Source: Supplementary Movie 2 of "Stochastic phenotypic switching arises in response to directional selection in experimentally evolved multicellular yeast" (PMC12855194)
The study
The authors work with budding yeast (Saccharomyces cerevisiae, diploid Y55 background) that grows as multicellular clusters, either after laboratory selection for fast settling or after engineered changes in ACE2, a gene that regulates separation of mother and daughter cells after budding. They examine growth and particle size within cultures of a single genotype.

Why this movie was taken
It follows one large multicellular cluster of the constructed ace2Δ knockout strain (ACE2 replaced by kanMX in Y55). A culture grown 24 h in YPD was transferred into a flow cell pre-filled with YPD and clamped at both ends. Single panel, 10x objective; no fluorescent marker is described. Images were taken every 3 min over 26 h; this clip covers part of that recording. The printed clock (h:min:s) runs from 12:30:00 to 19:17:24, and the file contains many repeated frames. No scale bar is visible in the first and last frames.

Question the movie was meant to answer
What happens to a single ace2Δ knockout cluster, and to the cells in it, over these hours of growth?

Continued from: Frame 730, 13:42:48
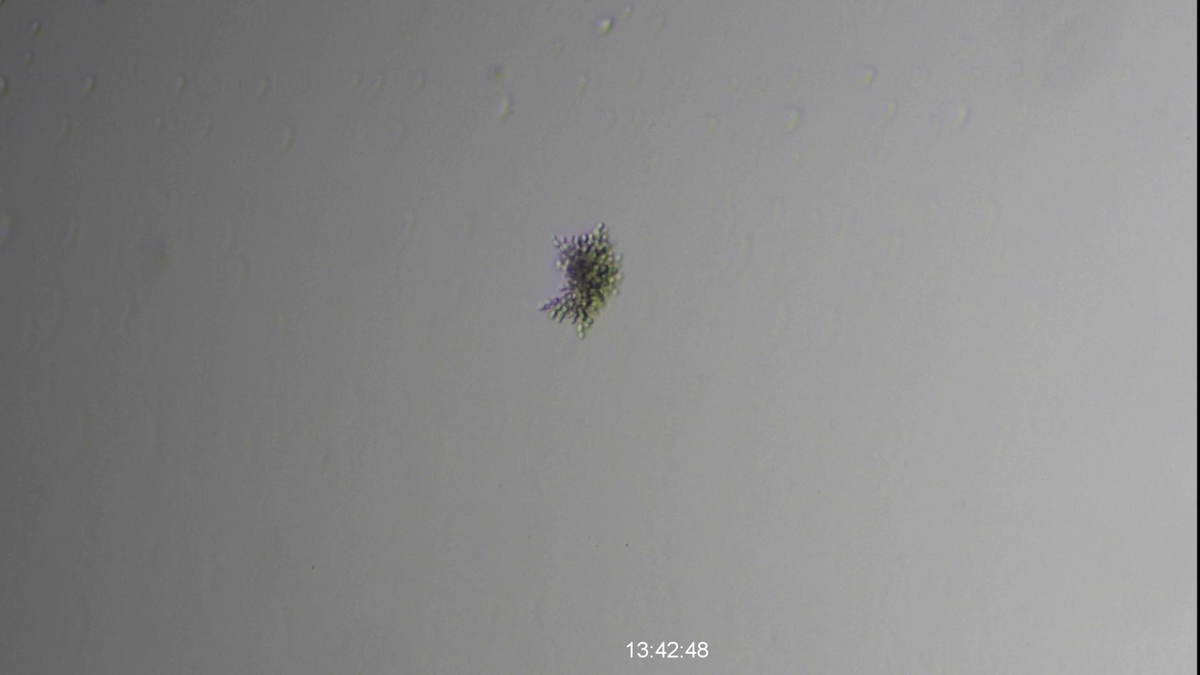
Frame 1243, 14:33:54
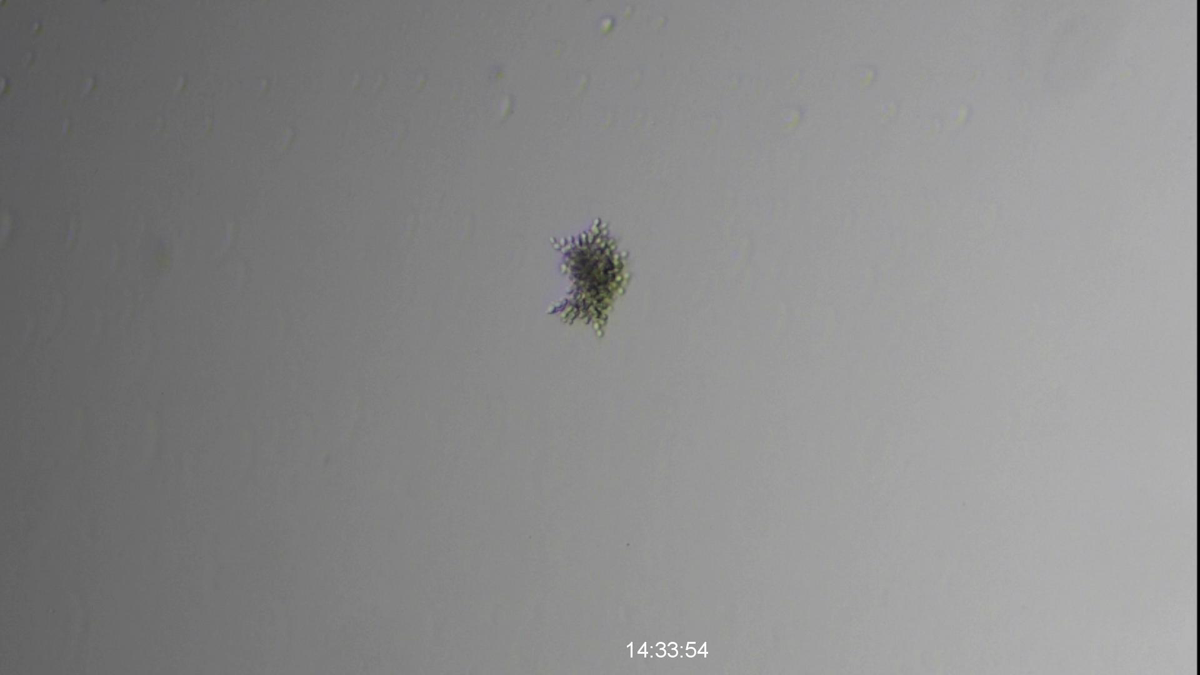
The remaining piece keeps growing slowly over these 51 minutes. It blocks about 14% more light and covers about 8% more area, rising gradually even while the piece lies still, so rotation is not the main cause. End-to-end span gains only about 2%, because new material fills the body and flanks more than it lengthens the tips. At the far end, the small outermost cell of 13:16 is now clearly bigger, nearly matching its neighbour: a daughter maturing while its bud-neck wall holds it to its mother.

A 90-minute doubling would add nearly 50% in cell volume here; the rise seen corresponds to a doubling in about four to five hours. The clock probably counts hours since loading, and growth was already measurable earlier, so a lingering lag from the 24-hour starter culture is unlikely. Partly depleted medium in the closed chamber, or starvation of the crowded core, fits better, but neither is measured.

The piece stays nearly still for some 40 minutes, then turns about 10 degrees in roughly the last eight. The chains bordering the concavity move together, consistent with intact bud-neck tethers, and no further branch or cell is seen to leave.

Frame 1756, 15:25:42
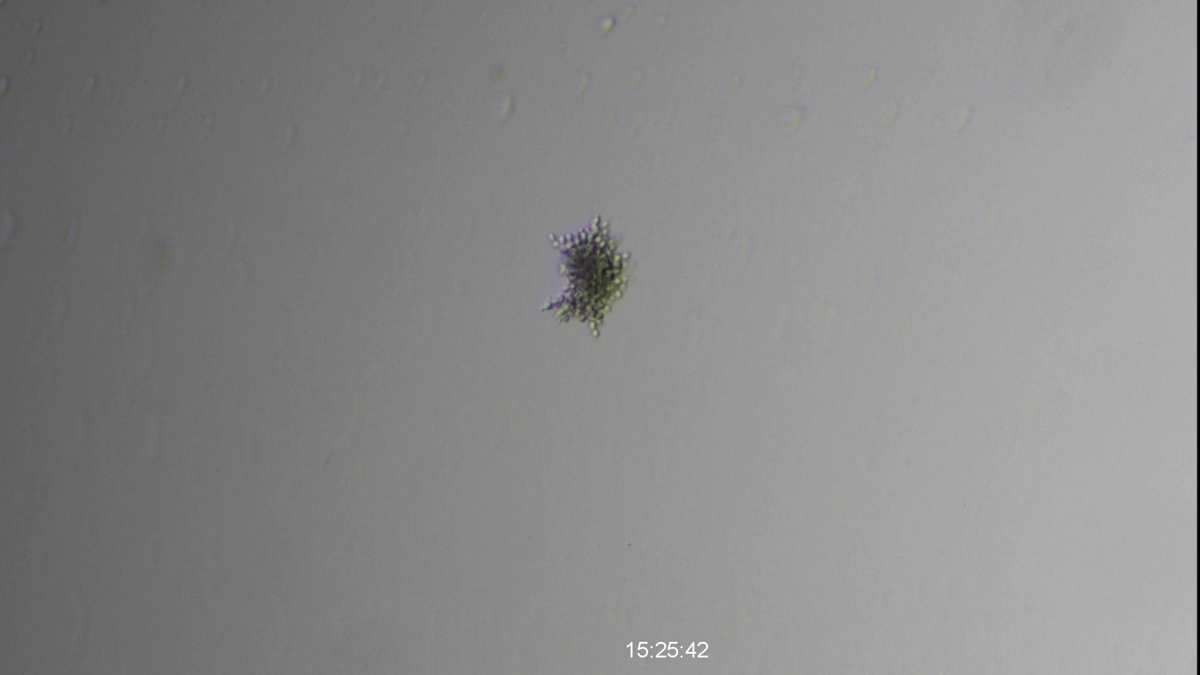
Cells at the edge of the remaining piece are budding. A new bud appears on the tip of the chain below the concavity at about 14:47 and another on the tip at the opposite end between about 15:00 and 15:12; both are still small at 15:25. The outermost cell at the far end, small at 13:16, has now reached full size. These tips can be followed because they project from the crowded body, and the buds keep their place through several turns, which tilt would not produce.

Growth of the whole piece agrees: it blocks about 9% more light and covers 6% more area than 52 minutes ago, while end-to-end span rises about 2%. A 90-minute doubling would add about 49% in cell volume, so the average rate is slow, near a doubling in six to seven hours, and lower than in the previous hour. Gradual nutrient depletion in the closed chamber is a likely reason, though not measured.

The piece rocks rather than turning steadily: roughly 10 degrees one way by 15:00, then about 15 degrees back within some eight minutes, with a small return afterwards. Such reversals fit fitful fluid motion. The branches survive them without detaching, and the concavity stays open more than two hours after the fracture.

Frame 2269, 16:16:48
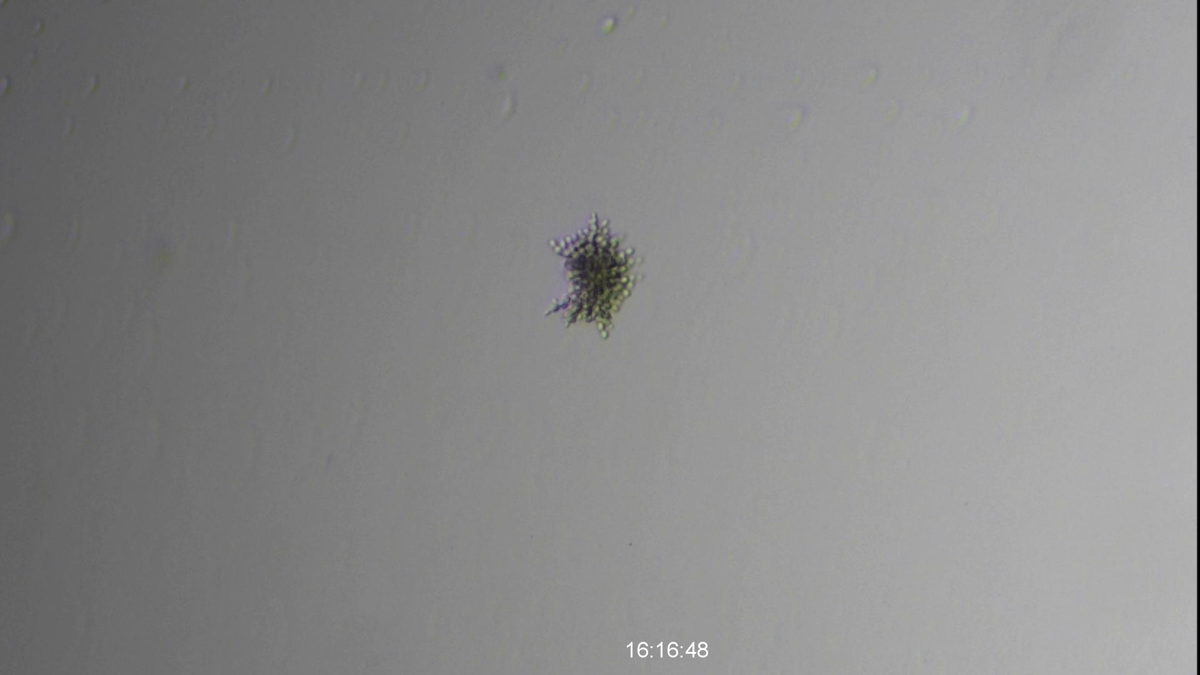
Budding continues at several tips of the remaining piece. The bud on the chain below the concavity lengthens into a narrow tip that carries the chain outward by part of a cell width. The bud on the opposite tip enlarges, and at the far end a new bud becomes visible beside the terminal pair at about 15:50 to 16:04. Each stays attached where it formed, as expected when daughters divide off normally but cannot digest the wall at the neck.

The piece blocks about 10% more light and covers 7% more area than 51 minutes ago, corresponding to a doubling in about six hours; a 90-minute doubling would give about 48% more volume. The fuller flank opposite the concavity is a less certain sign of growth, because much of that broadening appears between about 15:50 and 16:00, when the piece turns by several degrees and brings out-of-focus cells into profile.

End-to-end span rises by about 3% and the concavity stays open. Growth therefore adds cells mainly on existing branches and has not filled the break. No cell or branch detaches, so the uncleaved bud-neck walls hold more than three hours after the fracture.

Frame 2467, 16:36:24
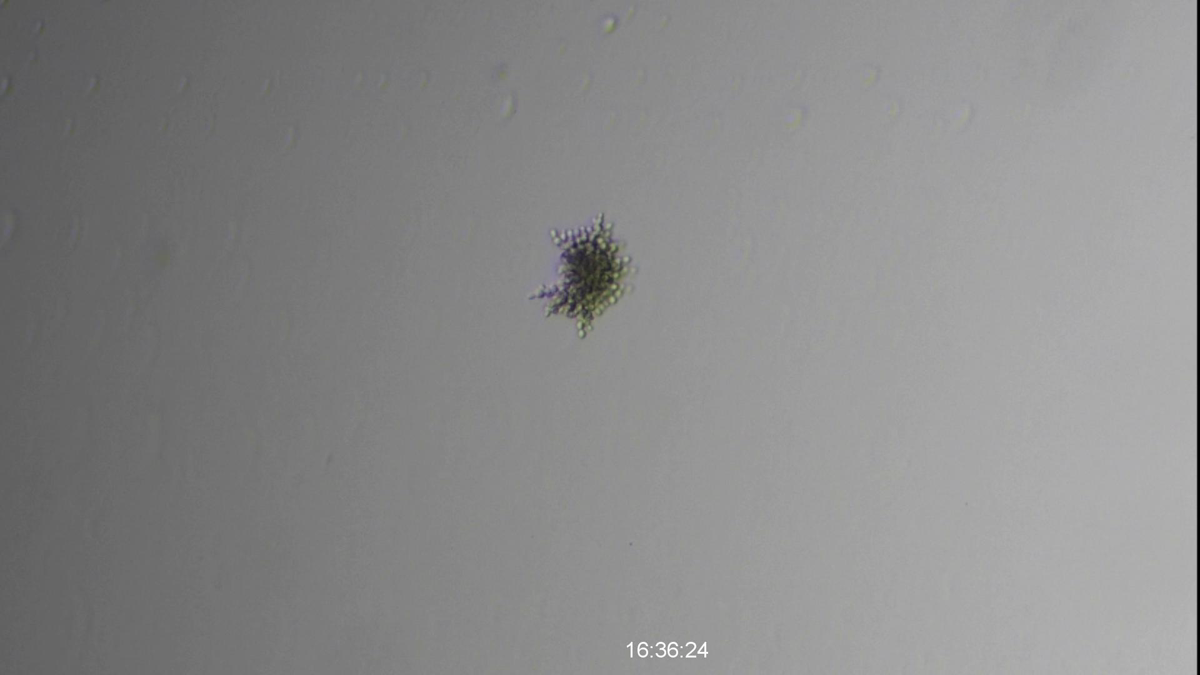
The remaining piece turns again as one tethered body, about 15 degrees in the image plane, while at least one of its buds keeps growing. The young bud beside the terminal pair at the far end, faint at 16:17, is distinctly larger by 16:36 and still joined at the same place. The piece as a whole gains little: light blocked rises about 1% and area less than 1%, which the turn could mask at this short interval.

The piece makes a small turn at the start and pauses for some ten minutes, then makes most of the swing in the last six or so. The chain below the concavity, the tips at both ends and the cells on the opposite flank all rotate together with nearly unchanged spacing, so the uncleaved bud-neck walls still carry load. The stop-and-go motion again suggests weak, fitful flow.

The extra cells on the flank opposite the concavity remain after this turn, showing that they belong to the piece, though not whether they are newly budded. No cell or branch is seen to leave.

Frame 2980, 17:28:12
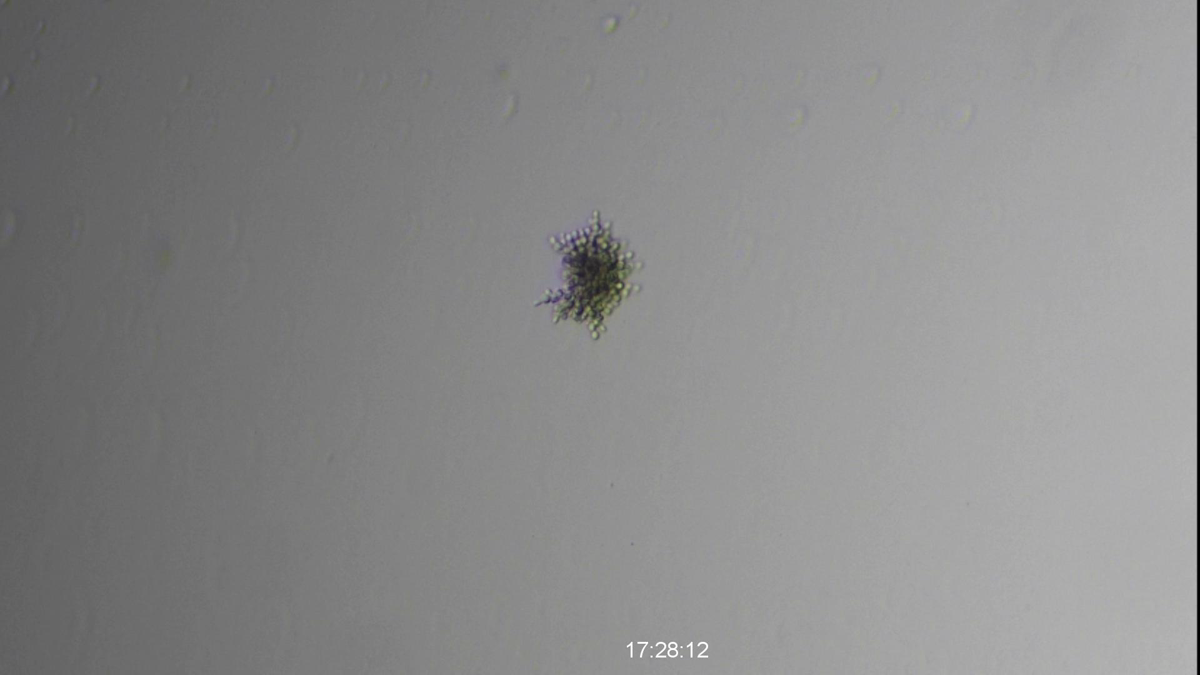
The remaining piece matures its buds into full cells without letting them go. The bud on the tip opposite the far end is now nearly the size of its mother, a little over two hours after it appeared; the tip bud of the chain below the concavity has become an elongated cell; and the side bud at the far end is approaching full size. Two hours or more for a bud to fill out is slow for YPD, where a whole cycle typically takes about 90 minutes.

The whole piece agrees: it blocks about 7% more light and covers 6% more area than 52 minutes ago, equivalent to a doubling in about eight hours. Since 13:43 the gains add up to about half again as much light blocked and nearly a third more area. Cells are therefore dividing, but more slowly as the hours pass, as expected if nutrients run down in a chamber where medium is not renewed. Quiescent or dead cells in the opaque core would also lower the average, and these images cannot separate those causes.

The piece shifts only a degree or two for about 40 minutes, then turns about 5 degrees near the end. The branches rotate together, and no cell or branch is seen to leave.

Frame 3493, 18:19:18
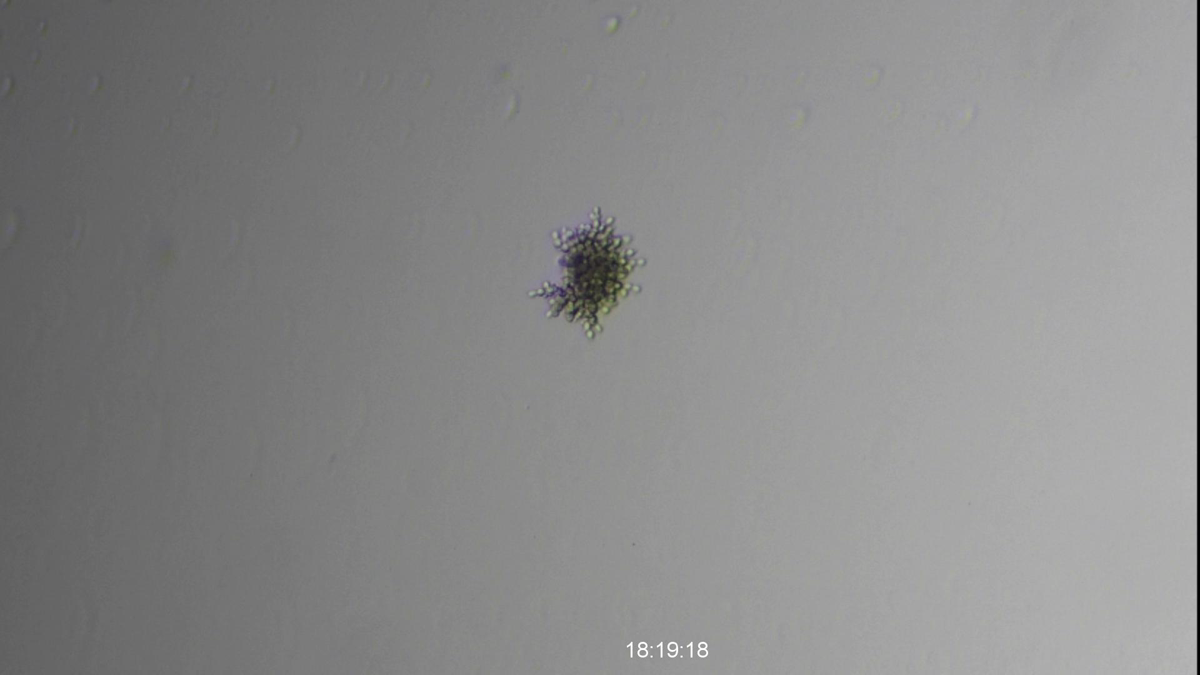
The remaining piece both grows and tilts, and stays tethered. It blocks about 13% more light and covers 9% more area than at 17:28. Roughly a third of the gain in light blocked and over half of the gain in area come in one step at about 17:50, when the chain below the concavity swings roughly 10 degrees and reaches further out while the other tips turn less. That step is tilt, perhaps with slight bending of the chain. The rest accumulates gradually before and after it, at a pace near a doubling in seven hours.

The tips support growth independently of tilt: the side bud at the far end fills out to a full cell by about 18:07, and the cell at the tip of the chain rounds up. The core looks fuller and the concavity a little shallower, to which rolling and new cells may both contribute.

A small particle gives direct support for flow. It enters at the far side and crosses the field from about 17:37 to 18:02, covering a little over a cluster width between exposures, so it was not shed by the cluster. The piece stays in place meanwhile, probably resting loosely in slower fluid at the chamber floor. Its bud-neck walls survive, with no visible loss of cells.

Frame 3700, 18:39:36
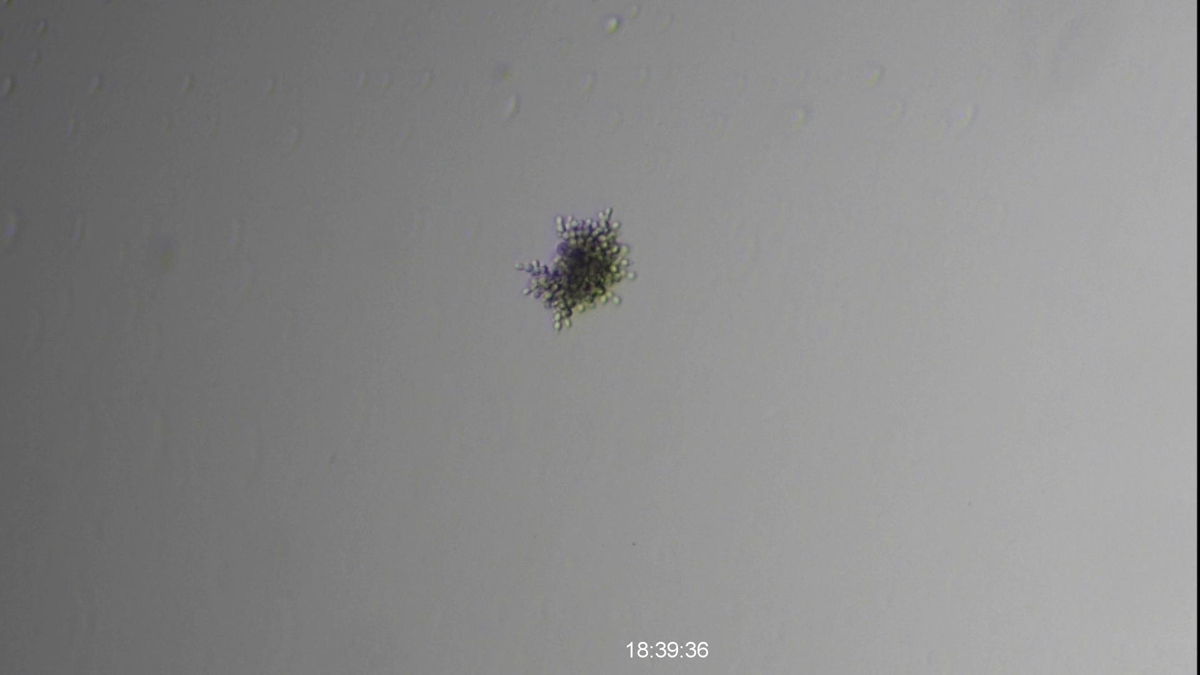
The remaining piece turns as one nearly rigid body, about 21 degrees in the image plane, while growing slowly. It is almost still until about 18:30, then rotates steadily at roughly 2 degrees per minute while creeping sideways by about a tenth of its width, again most likely moved by weak flow. The chain below the concavity, both end tips and the cells on the opposite flank all turn by nearly the same angle. That chain is therefore not swinging on a loose neck, which favours tilt over bending for its unequal swing in the last interval.

End-to-end span rises by about 2 to 3% and light blocked by about 4%, while area gains about 1%. These are small, but they continue the earlier rate of roughly a doubling in six to seven hours. At the far end, the outermost cell, once the small daughter of the last pair, has begun to show a tiny bud of its own by 18:39, so a lineage is extending outward without separating. No branch or cell leaves, and the uncleaved bud-neck walls still hold more than five hours after the fracture.

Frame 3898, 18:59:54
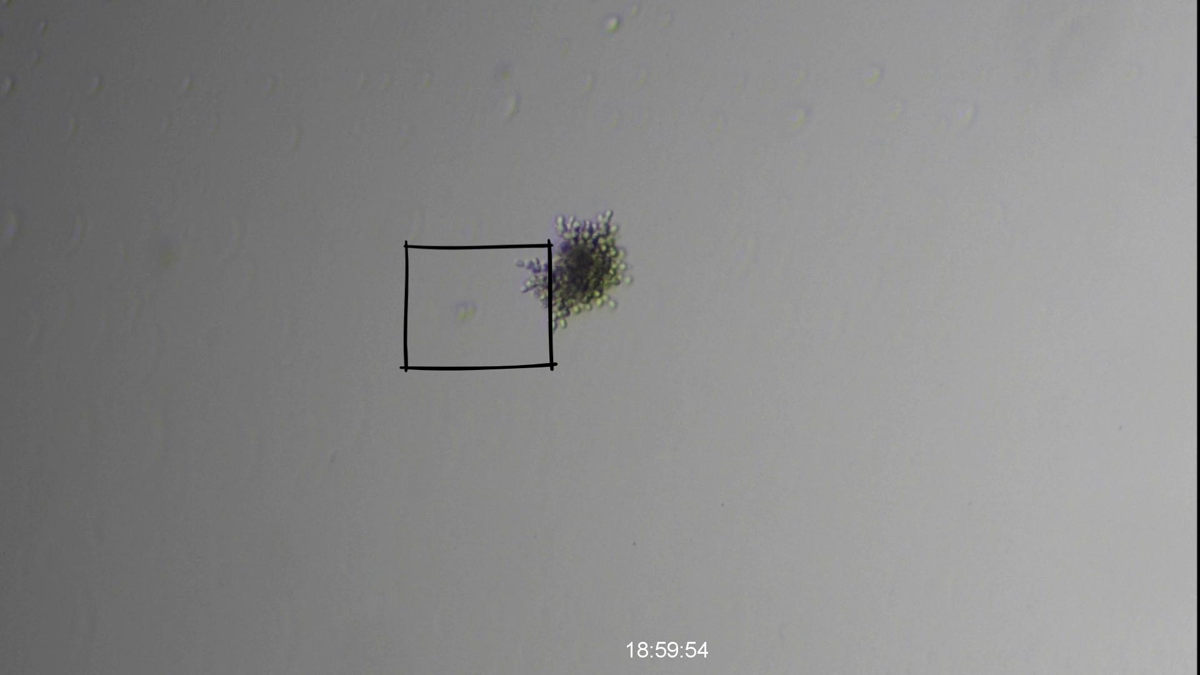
The remaining piece has probably shed a small group of perhaps two to four cells, its first apparent loss since the large fracture almost six hours ago. The cluster is nearly still and nothing lies beside it at 18:53:36. By 18:54:18, in the next exposure, a faint, out-of-focus group sits against the branches below the concavity, and by 19:00 it is about half a cluster length away, inside a new box drawn by the authors. Nothing is seen approaching from the upstream side beforehand. Appearance against the branches followed by outward drift favours release, but no parent branch is identifiable, so a fragment passing at another depth remains possible.

The whole piece is displaced by about one cell width and turns some 6 degrees in the exposure where the group appears, then swings mostly back by the next. A brief pulse of flow that moved the cluster and freed or exposed the group would explain both, though the order is not recorded.

Breaking one bud-neck wall near a chain tip frees only the few cells beyond it, whereas a break nearer the core frees a large branch. The piece has been adding cells, so crowding strain could have contributed, as could a weak or dying cell at the link, or residual septum digestion without Ace2. Whether the freed cells are alive and can found a cluster is not shown.

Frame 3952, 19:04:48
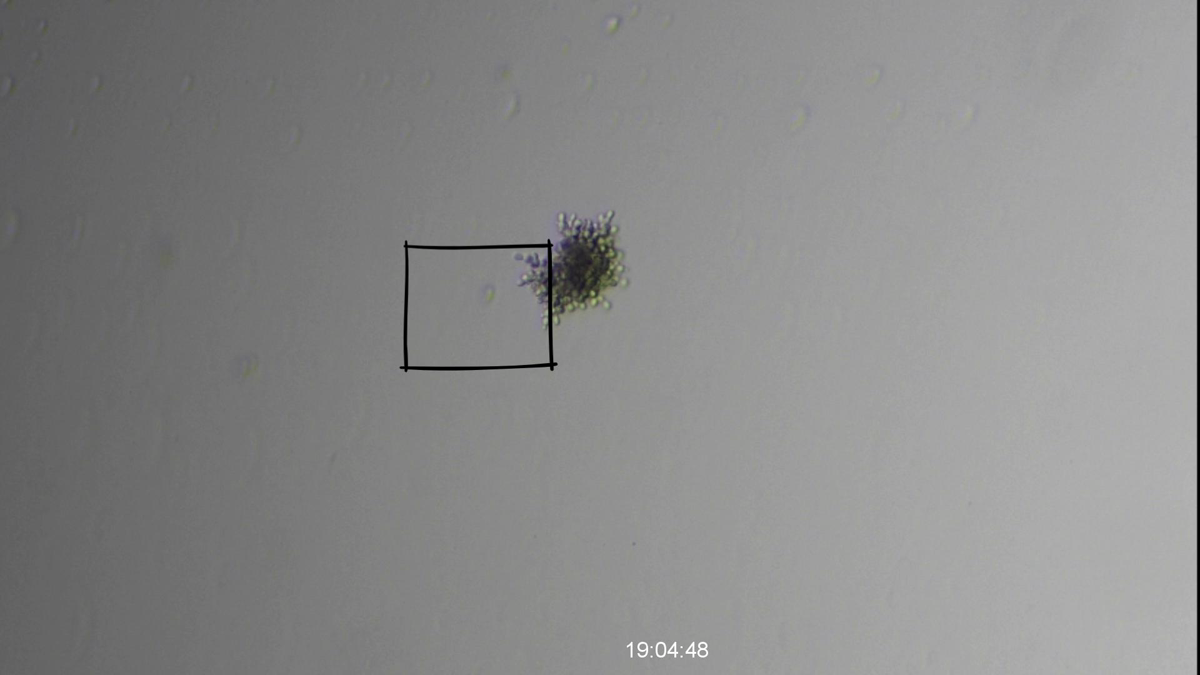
The remaining piece has probably shed a second small group, perhaps one to three cells, minutes after the first. The earlier group keeps drifting away from the cluster in nearly equal steps. Then, between about 19:02:42 and 19:03:24, a compact, slightly elongated body appears just beyond the branches below the concavity, following almost the same path. At the first group's pace, it would have lain over the cluster one exposure earlier, and nothing was seen approaching on the far side beforehand. Both points strengthen release over passing debris, though a fragment hidden at another depth remains possible.

Two losses so close together suggest several weak bud-neck links in one region, perhaps stressed by the same flow. Breaks near chain tips would explain such small groups, but no broken link is visible. The main piece turns only about 3 degrees and keeps its size and branch layout, so the loss is minor and most tethers hold. Neither regrowth nor viability of the freed cells is shown.

